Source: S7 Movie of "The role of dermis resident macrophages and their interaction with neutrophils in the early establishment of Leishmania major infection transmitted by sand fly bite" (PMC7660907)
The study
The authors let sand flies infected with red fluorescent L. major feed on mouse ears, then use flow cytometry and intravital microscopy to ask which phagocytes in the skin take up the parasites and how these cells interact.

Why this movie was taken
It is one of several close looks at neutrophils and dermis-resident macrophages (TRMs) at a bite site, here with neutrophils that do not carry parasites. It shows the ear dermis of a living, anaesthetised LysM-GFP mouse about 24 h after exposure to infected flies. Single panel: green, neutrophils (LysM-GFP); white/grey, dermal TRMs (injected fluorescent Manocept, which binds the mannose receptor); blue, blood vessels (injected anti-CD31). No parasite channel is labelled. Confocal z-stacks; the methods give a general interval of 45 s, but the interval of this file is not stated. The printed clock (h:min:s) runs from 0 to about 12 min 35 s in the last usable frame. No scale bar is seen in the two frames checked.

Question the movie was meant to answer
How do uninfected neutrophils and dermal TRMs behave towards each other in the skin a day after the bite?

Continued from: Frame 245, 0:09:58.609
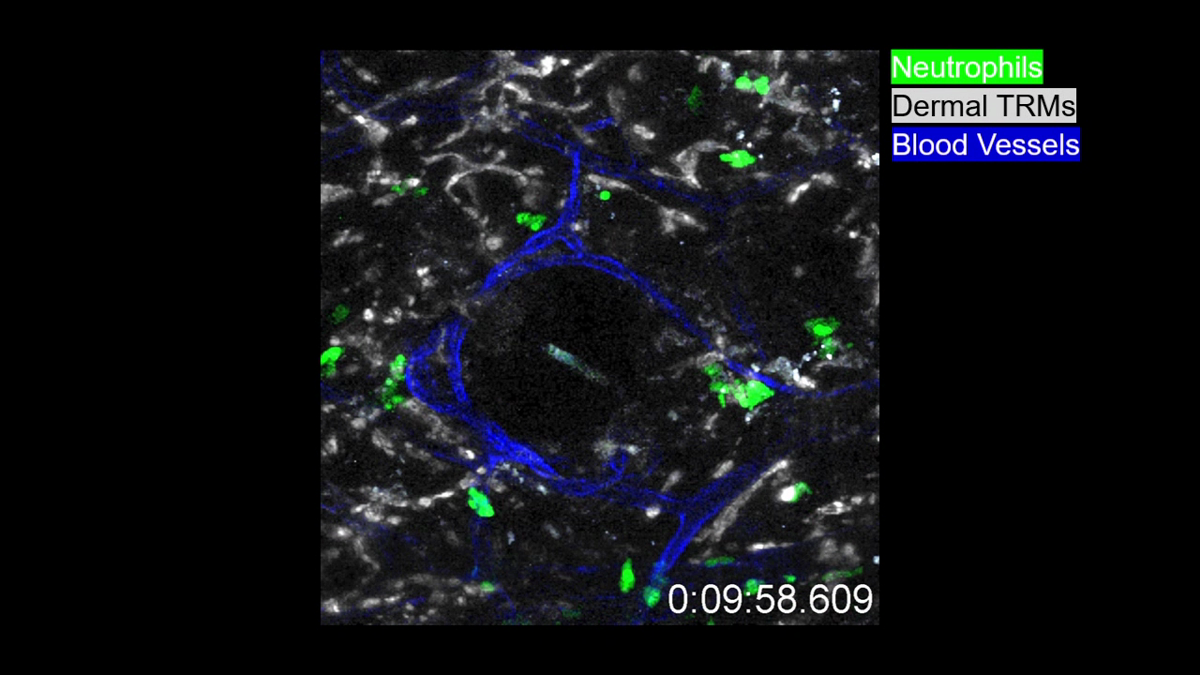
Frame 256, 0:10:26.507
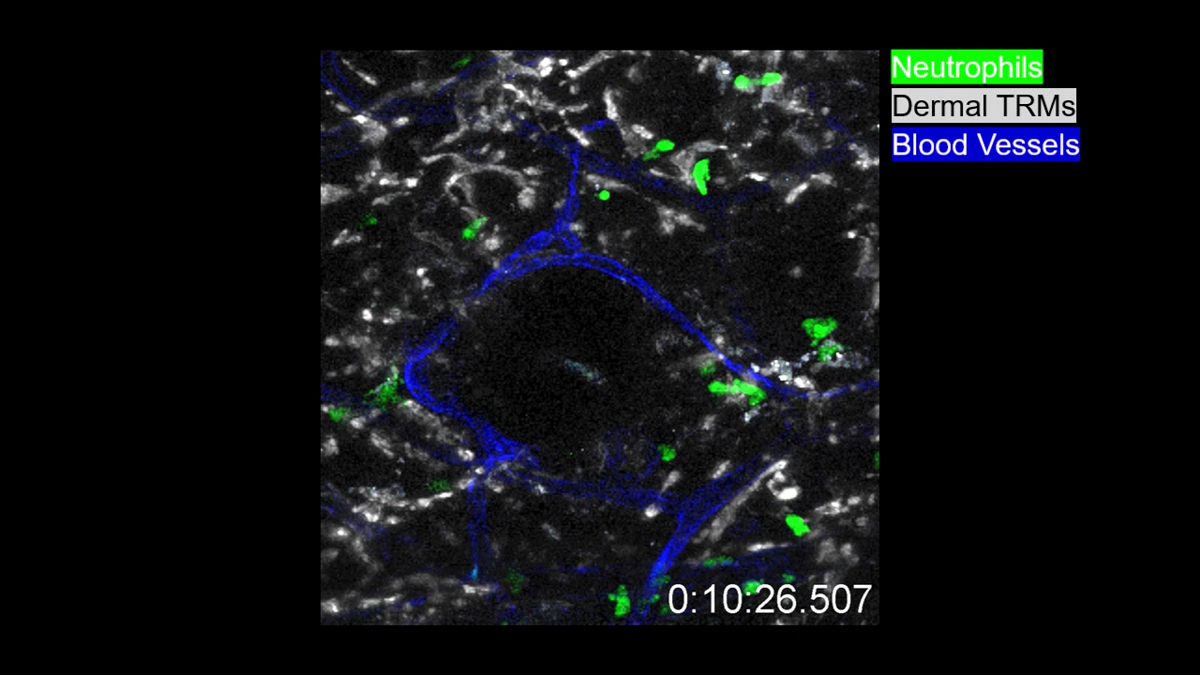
The neutrophils keep treating macrophages as brief stops. The cell that had just reached a compact macrophage rounds its edge and moves about a body length beyond within half a minute, so it did not arrest. In the upper dermis, two neutrophils approach one branched macrophage from opposite sides: one bends into a crescent along its concave edge, the other stretches past its far side. The crescent suggests the neutrophil is using the macrophage surface as a guide or foothold, but a shared path through the matrix would also fit. The macrophage does not reach for either.

The neutrophil that crossed the vessel branch crawls on past another macrophage, and the one beside the small lower vessel also leaves. The rounded body by the upper process stays put, as a fragment would.

The cluster beside the capillary flattens into a strip, with no clear new recruits. The follicle hair and inner capillary loop fade together, so the imaged depth has probably shifted; this shrinkage, and brightening at the older remnant, cannot be read as swarm change.

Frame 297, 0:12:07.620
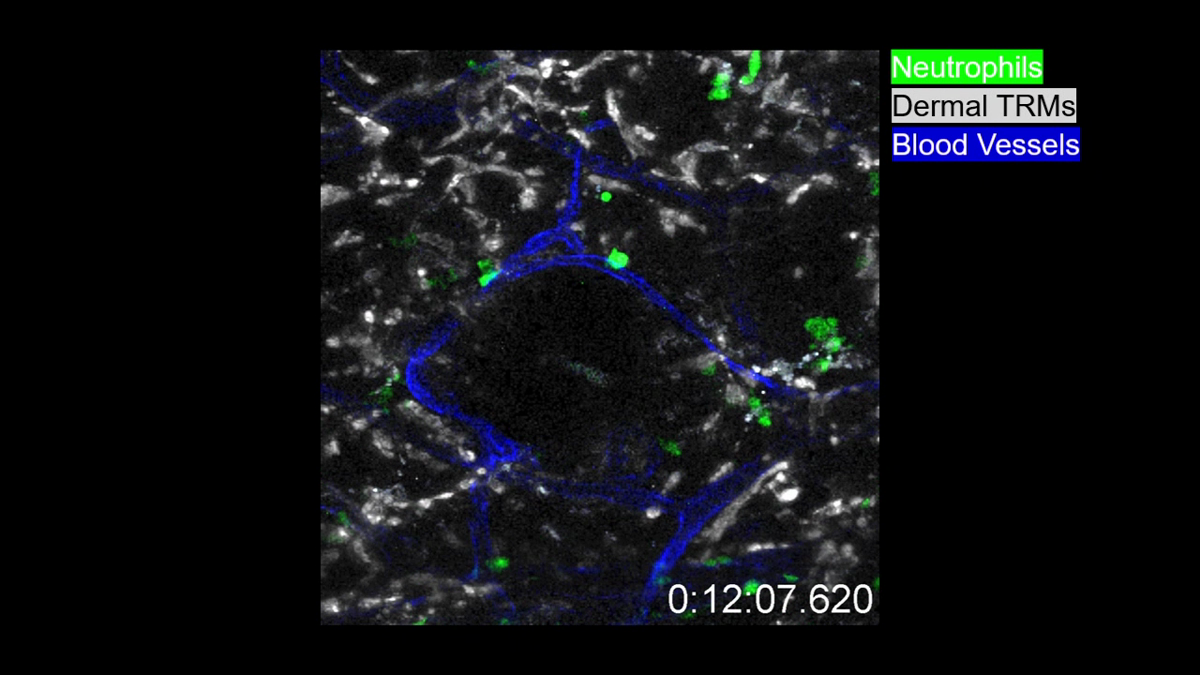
Two neutrophils now converge on the capillary over the follicle, so the vessel-side tissue may offer a shared cue or an easy path. The crescent-shaped cell leaves its branched macrophage within about 20 seconds, lingers while changing shape in sparsely populated dermis, then stretches past another macrophage and rounds up at the capillary. A second reaches the same vessel from the other side. Both overlap CD31, but contact, perivascular crawling and re-entry into blood cannot be told apart.

The other neutrophil at that macrophage crawls to the rounded body, stays beside it for about half a minute and disappears from view, leaving it intact; a lasting fragment still fits, but it does not hold visitors.

The patch across the follicle gains another neutrophil from the side, which then slides onto the Manocept-bright macrophage next to it, so attraction there persists weakly. The strip beside the capillary splits into two parts with different fates. The part lying over a rounded macrophage fades where it is and uncovers that macrophage, which would fit slow uptake by it, though loss of GFP alone would look the same. The other part keeps changing shape and stretches toward the Manocept-bright grains, as a living neutrophil would. Neutrophils in the upper dermis bunch beside macrophages, then separate, while the macrophages stay put.

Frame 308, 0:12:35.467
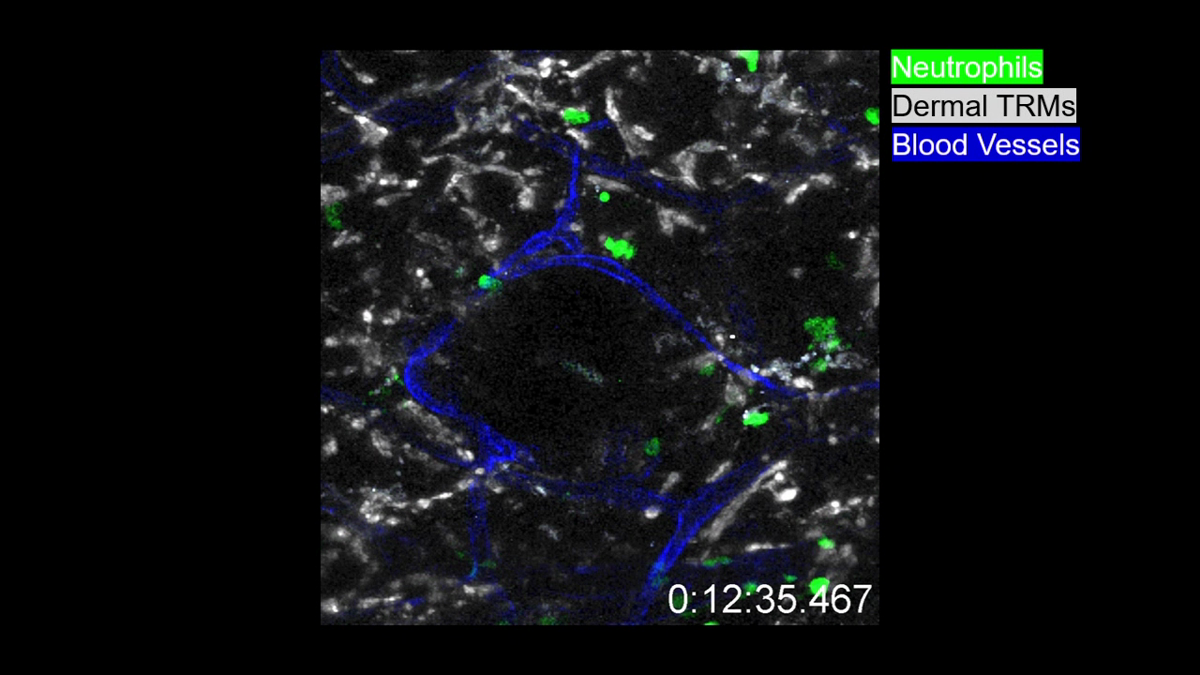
The neutrophils are again leaving contacts that looked settled, so the gathering at the follicle capillary was a stopover. The neutrophil on top of it stretches away from the vessel and ends as a lobed cell in the dermis. This argues against re-entry into blood for that cell and fits a perivascular pause followed by a new leading edge. Its neighbour extends outward, then shrinks back to a small body still overlapping CD31.

On the follicle side of the other capillary, the elongated neutrophil that had reached the Manocept-bright grains rounds up within ten seconds into a bright, compact cell pressed against them. It changes outline but stays there, so the gathering had contained at least one living cell, unless this one arrived from a different depth. Another neutrophil became ragged on these same grains earlier, so the grains may be a place where neutrophils tend to stop. The macrophage beside them is now bare of neutrophil signal.

The patch across the follicle and the rounded body persist without clear new recruits. Neutrophils still enter elsewhere, while the macrophages stay put throughout: contact depends on neutrophil movement, and lasting arrest is local.

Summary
Dermal macrophages form a nearly fixed network while LysM-GFP neutrophils crawl through it, so neutrophil movement makes and breaks most contacts. At 0:00 the neutrophils lie mostly in a band on one side of the follicle. By 2:00 their clumps have loosened, and one neutrophil has set around a Manocept-bright fleck. By 4:55 four more have stopped and become ragged patches: by the upper macrophage process, at the capillary loop, on grains across the follicle, and near the macrophage cluster there. Once set, their outlines stay fixed while most lose GFP and nearby macrophages stay in focus, so decline or death fits better than spreading or a depth change. The first had faded below a tenth of its peak by 6:36. From 6:36 newcomers reach two remnants. By 8:18 one holds a small, swarm-like cluster, and two older remnants vanish as neutrophils reach them. The cluster loosens by 9:59, but one member arrests on the remnant and is still there at 12:35. Neutrophil signal in the dermis around and above the follicle rises several-fold by 9:40, before a shift in imaged depth prevents further comparison. On the printed clock a moving neutrophil covers about half its diameter per 9 s, roughly 30 µm/min for a 10 µm cell, which is fast, so the clock may run short of real time.

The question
The movie answers partly. Most neutrophils treat macrophages as brief stops: cells crawl past or leave them in the intervals ending at 0:27, 6:36, 10:27 and 12:08. A minority stay, notably beside the upper macrophage process from 3:13 to 5:30, and these end as remnants. The macrophages keep their positions from 0:00 to 12:35 and do not visibly chase or cloak neutrophils. Engulfment is not shown either, although one remnant fades on top of a rounded macrophage between 10:27 and 12:08. Overlap in depth limits claims of true contact, and slow or fine macrophage responses could be missed. With no parasite channel and no infected neutrophils for comparison, the movie cannot show whether infection status changes this behaviour.

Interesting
First, neutrophils may both gather at and clear the remains of other neutrophils. They gather at one remnant (6:36 to 8:18). The small bright body there and the ragged patch on the grains, both fixed for minutes, disappear as neutrophils arrive (about 7:40 to 8:18). Neutrophils engulf dead neutrophils in inflamed lung [PMC1716176]. Confidence is high for the disappearances, moderate for uptake, low for an LTB4 cause. A death dye, track analysis against random paths, and LTB4-receptor blockade would test it.

Second, the small rounded body beside the upper macrophage process persists from about 5:40 to 12:35, losing a lobe but attracting no lasting visitors. It is probably a neutrophil fragment that the macrophage has not cleared. Persistence is certain, identity is not. Annexin V, a nuclear dye and longer imaging would help.

Third, several neutrophils stop and freeze around Manocept-bright flecks or grains (1:13, 3:04, 3:41). At two sites the material was there before the neutrophil and stays after its GFP is gone, so it was neither brought nor carried away. It could be macrophage debris, which may arrest neutrophils, or partly autofluorescent matter, since the first fleck also shows in the vessel channel. Orthogonal views of the z-stacks, a genetic macrophage reporter and an empty detection channel would distinguish these.

